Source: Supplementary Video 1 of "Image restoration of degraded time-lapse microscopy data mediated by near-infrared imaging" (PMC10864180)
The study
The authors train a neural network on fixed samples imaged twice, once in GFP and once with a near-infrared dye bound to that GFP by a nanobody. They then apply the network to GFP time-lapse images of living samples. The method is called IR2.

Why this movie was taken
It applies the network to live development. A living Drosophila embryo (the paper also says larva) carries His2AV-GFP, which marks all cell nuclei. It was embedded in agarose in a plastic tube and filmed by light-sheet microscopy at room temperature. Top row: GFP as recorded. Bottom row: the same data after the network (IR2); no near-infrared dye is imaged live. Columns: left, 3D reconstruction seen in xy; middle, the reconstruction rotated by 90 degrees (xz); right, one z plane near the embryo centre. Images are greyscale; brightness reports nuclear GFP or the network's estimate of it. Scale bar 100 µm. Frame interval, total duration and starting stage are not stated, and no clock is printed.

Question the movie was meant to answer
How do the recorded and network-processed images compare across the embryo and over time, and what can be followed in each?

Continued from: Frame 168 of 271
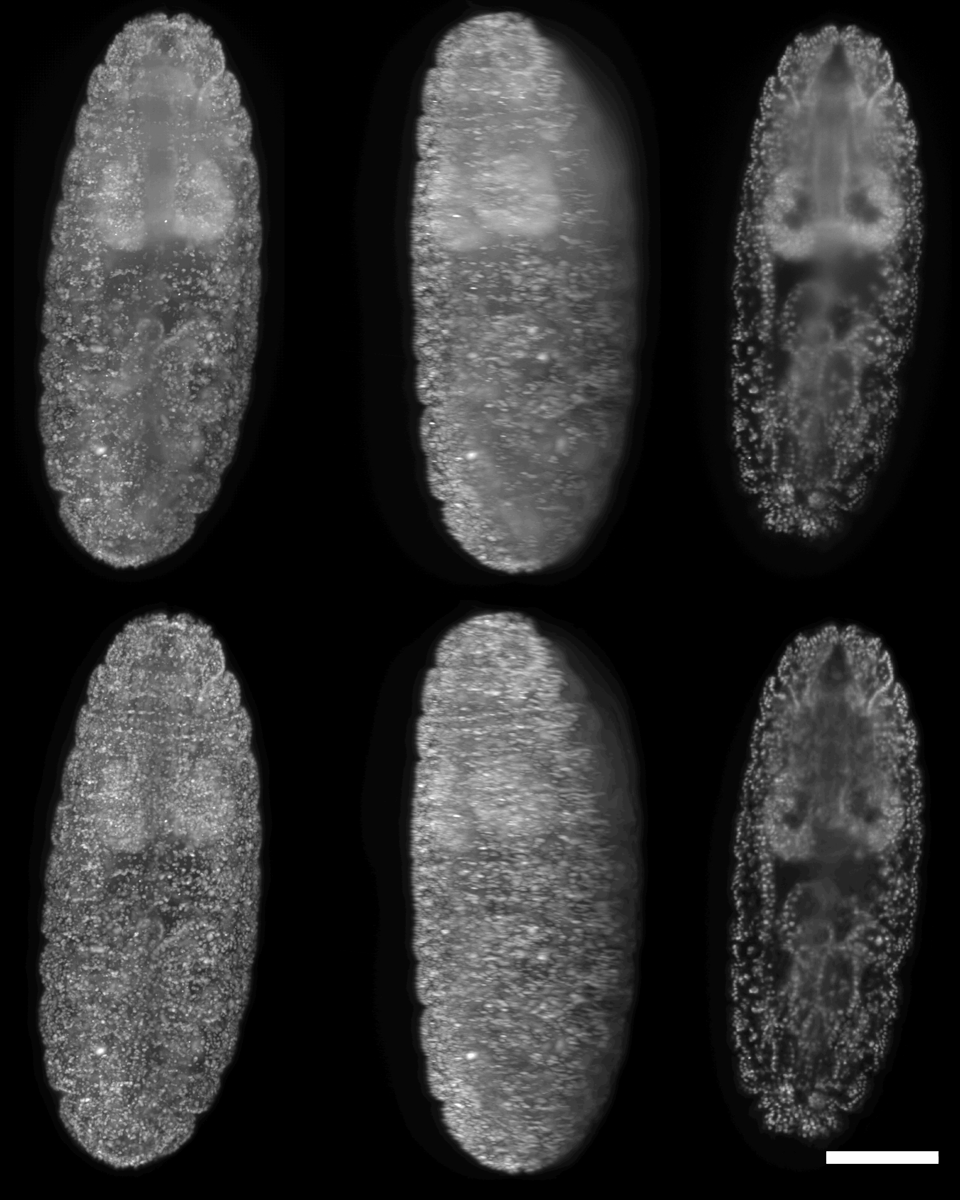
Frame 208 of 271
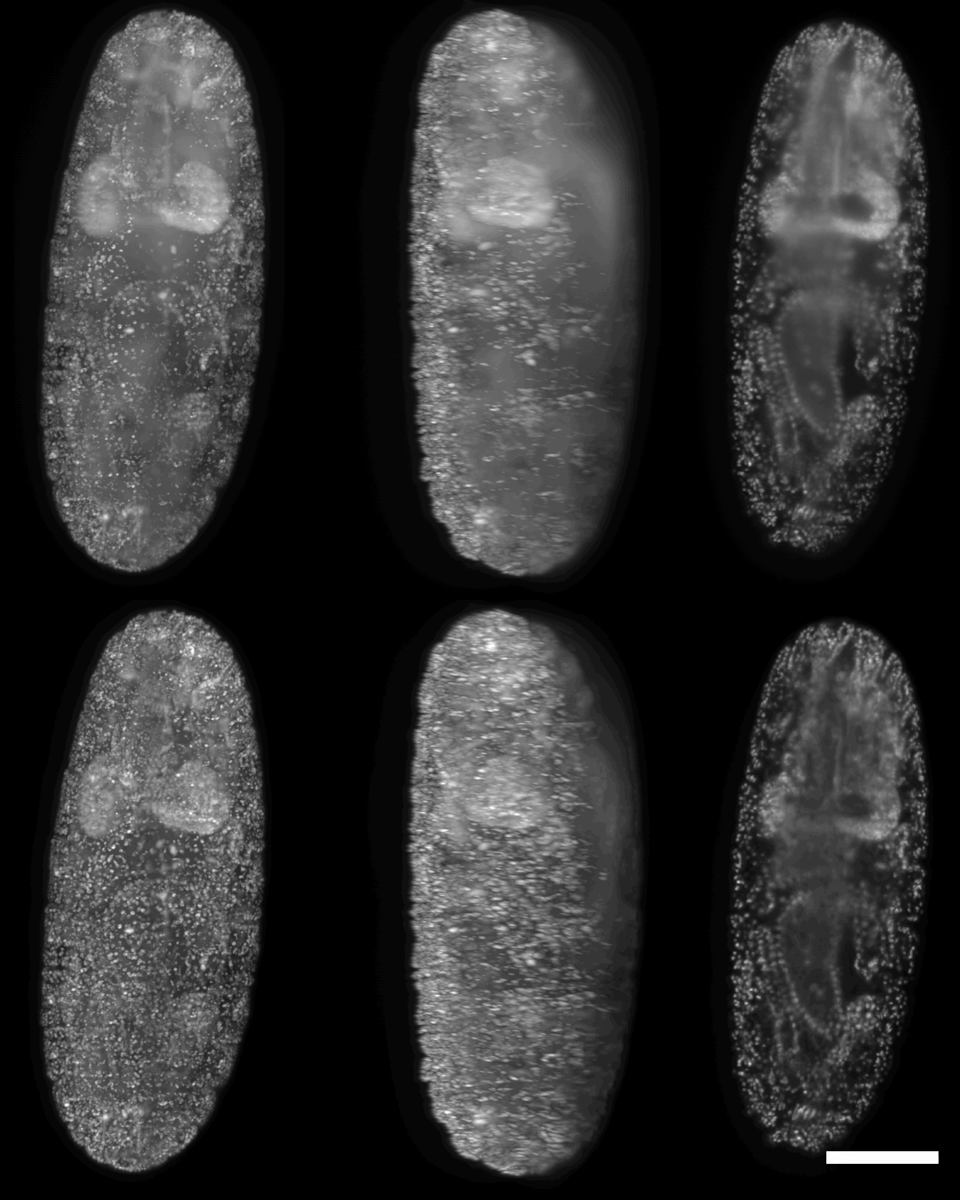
The embryo is probably becoming a muscular late embryo: its gut loops keep shifting, and its body appears to roll slightly inside a nearly fixed outline. The midgut pockets lengthen into arching tubes by frame 188. At 200 two tubes lie side by side, one with large, very bright nuclei in its lumen, probably yolk nuclei; by 208 one elongated, nuclei-lined chamber fills much of the mid-trunk plane. This fits continued looping, perhaps with visceral muscle contraction. The brain lobes stay paired until 195, then only one shows a clear neuropil centre while the midline pharyngeal cavity becomes a narrow, tilted slit, so a roll explains this better than losing one neuropil. Body-wall twitching is a likely cause, though the label cannot show contraction and such sparse images cannot catch a single twitch.

A compact ball of large nuclei, about 35 µm wide, becomes recognizable beside the rear gut from 192, possibly a gonad. The brain lobes stand out as rounder, more compact masses, and the segmental grooves flatten, perhaps as the embryo fills its egg case.

In the side view, recorded GFP resolves about a tenth fewer separate spots than at 168, whereas the IR2 count barely changes; developing cuticle might contribute, but it is unlabelled. IR2 also dims the tissue joining the lobes, so its brightness should not be read as histone content.

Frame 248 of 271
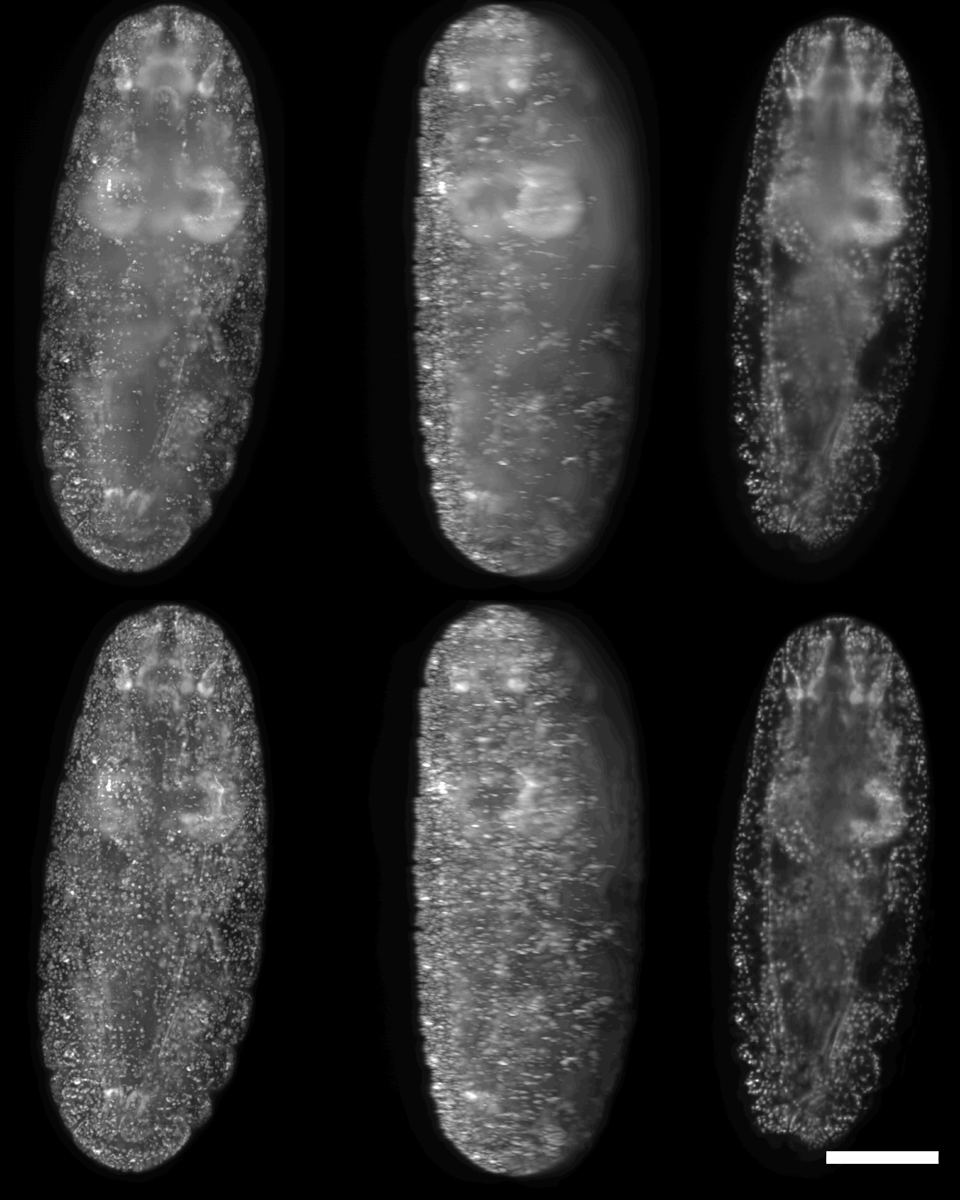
The late embryo now moves within its case, probably through body-wall and gut muscle contraction, although this nuclear label cannot show either. Both neuropils share the central plane again by frame 241, supporting the earlier roll interpretation, and one is less distinct again by 248. Deep bulges re-form along the rear flank, so the earlier flattening of the grooves was not lasting.

The elongated midgut chamber narrows and is no longer clear in this plane by 241, fitting continued gut looping or displacement. Dark, shifting gaps separate body wall from viscera, probably body cavity. From 232 a straight line of nuclei on each side converges toward the rear, one of them clearly double-walled. The pairing favours the dorsal tracheal trunks, which run along both sides from the rear (PMC3998915), over the single hindgut. Paired bright spots joined by an arch in the head probably belong to the developing mouthparts and pharynx.

A cluster of about a dozen large, very bright nuclei lies within an arched gut outline in one recorded image only (frames 224 to 231), in both versions, so IR2 did not invent it. Similar nuclei lay in the gut lumen at 200, so these are probably yolk nuclei shifted by the gut. IR2 resolves more surface nuclei, but dims the brain-lobe glow that recorded GFP retains.

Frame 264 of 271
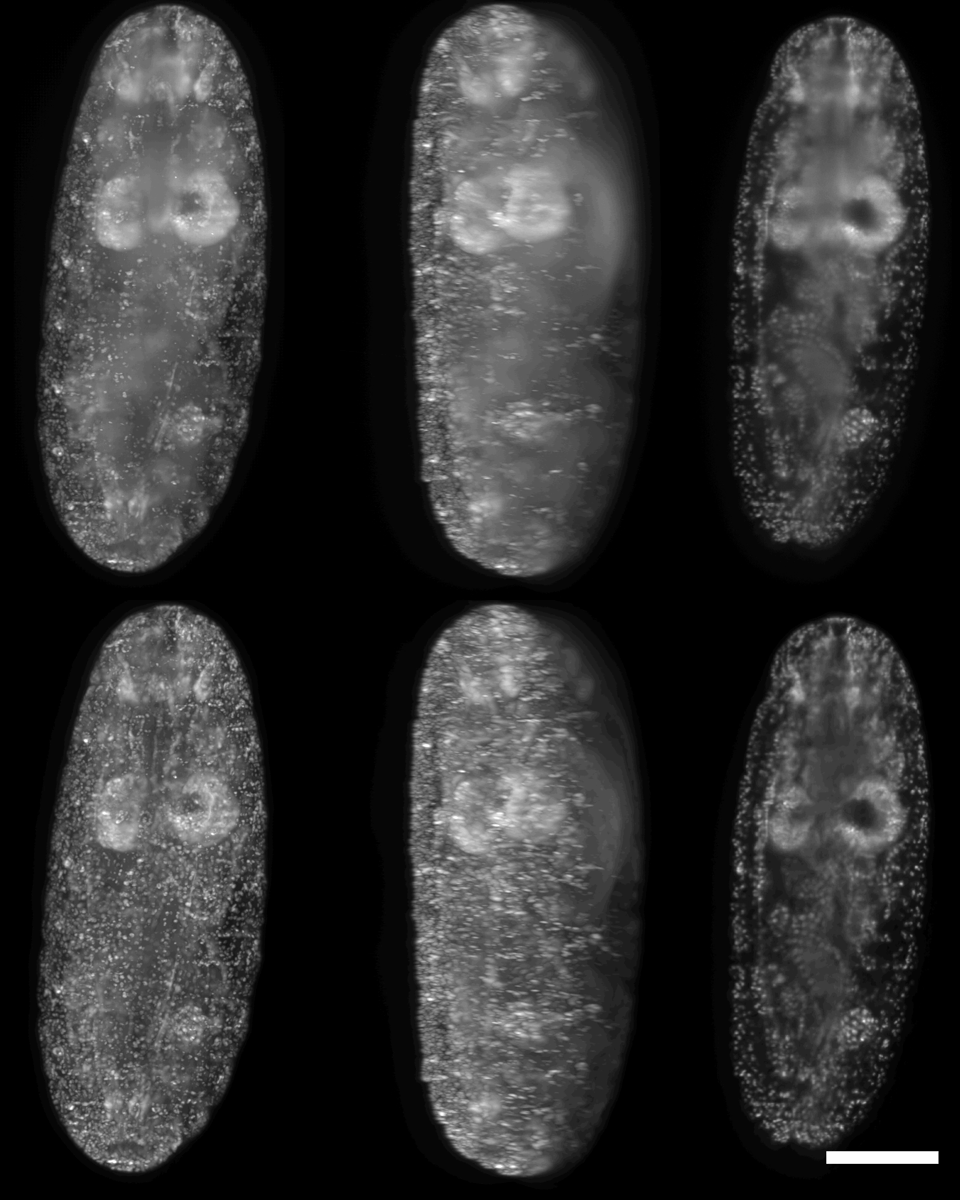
The embryo keeps moving inside its case, and its organs shift without a net change in body length. The deep rear-flank bulges of 248 have smoothed out by 264. Such coming and going fits body-wall muscle contracting and relaxing better than permanent reshaping. In the head, the arch joining the paired mouthpart spots fades and a shallow fold indents one side, probably as the head flexes or draws in.

Both neuropils share the central plane at 256, then one centre appears larger at 264, consistent with another slight tilt. The paired, probably tracheal, lines flank the gut at 256 and are less complete at 264, where the gut shows an arching profile lined by rows of nuclei; peristalsis or displacement could do this.

The compact ball of nuclei, about 35 µm wide, persists beside the rear gut in both versions, where it has been recognizable since 192. Its persistence while the gut loops change favours a gonad over a loop cut across, and a looser clump at the same level on the opposite flank may be its partner. In other studies, germ cells and somatic cells on each side compact into a roughly spherical gonad (PMC1885258); a germ-cell marker would decide here.

IR2 now retains the brain-lobe rims but still dims the tissue between them, so its dimming varies with position.

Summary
The Drosophila embryo builds its body by moving connected sheets of cells, which His2Av-GFP reports through the position and density of their nuclei. The file holds only 26 recorded moments: frames 1 to 71 are one image, and each later image is held for about eight frames. At frame 1 the germ band was probably still folded, with sparse amnioserosa nuclei wrapped around it. Its tail moved about 40 µm by the next image (72), then about 100 µm in each of the next two (80, 88), reaching the rear pole while amnioserosa covered the yolk. By 120 epidermis was advancing over a shrinking amnioserosa; by 144 the back was closed and the projecting front lobe gone, consistent with head involution. The front yolk space then split into walled pockets (160–168), probably gut chambers and loops, and the brain lobes compacted around nuclei-poor neuropil. From about 195 to 264 organs shifted and the body tilted inside a nearly fixed outline, probably through muscle activity. Forces, cell borders and muscle are unlabelled, so those mechanisms come from other work. The interval between images is not given, so true rates are unknown and quick movements are not followed.

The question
The movie answers this partly. IR2 gives distinct nuclei where recorded GFP is haze, most clearly on the flank and amnioserosa margin at frames 1 and 80, and over the midline file and segmental rows at 144. At frame 1 it resolves about 1,370 separate spots in the front view against 990 in recorded GFP. Across the movie, 71–89% of IR2 spots in the reconstructions, and at least 90% in the central plane, sit on a local rise in recorded GFP, against roughly 30–40% of random positions, so IR2 mostly sharpens weak recorded signal; the remaining spots are unverified without a near-infrared image of this embryo. Retraction, closure, gut remodelling and brain compaction can be followed in both versions; IR2 mainly adds surrounding epidermal nuclei and tissue borders. The far side stays blurred in both at 208 and 264. IR2 dims diffuse brain signal, so its brightness is not histone content. The spacing of the images does not test single-nucleus tracking.

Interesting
First, between 88 and 120 the exposed amnioserosa lost about 40% of its area (20,000 to 12,000 µm²) while the nuclei counted in it fell only from about 130 to 117. The sheet therefore seems to shrink by crowding more than by cell loss. I have moderate confidence, because underlying yolk nuclei may be included and the hindgut hides part of the field. A membrane label with a caspase reporter would test it.

Second, the dorsal midline file at 144 arose from the crowded amnioserosa and was no longer distinct by 160. Internalized amnioserosa dying is plausible, with moderate confidence; sinking or rolling could hide it. Amnioserosa and cardioblast markers with a caspase reporter would separate these.

Third, a compact ball of nuclei about 35 µm wide stays beside the rear gut from 192 to 264 while the gut loops change, and a looser clump on the opposite flank may be its partner. This favours a gonad over a cut gut loop, with moderate confidence. Vasa labelling would decide.

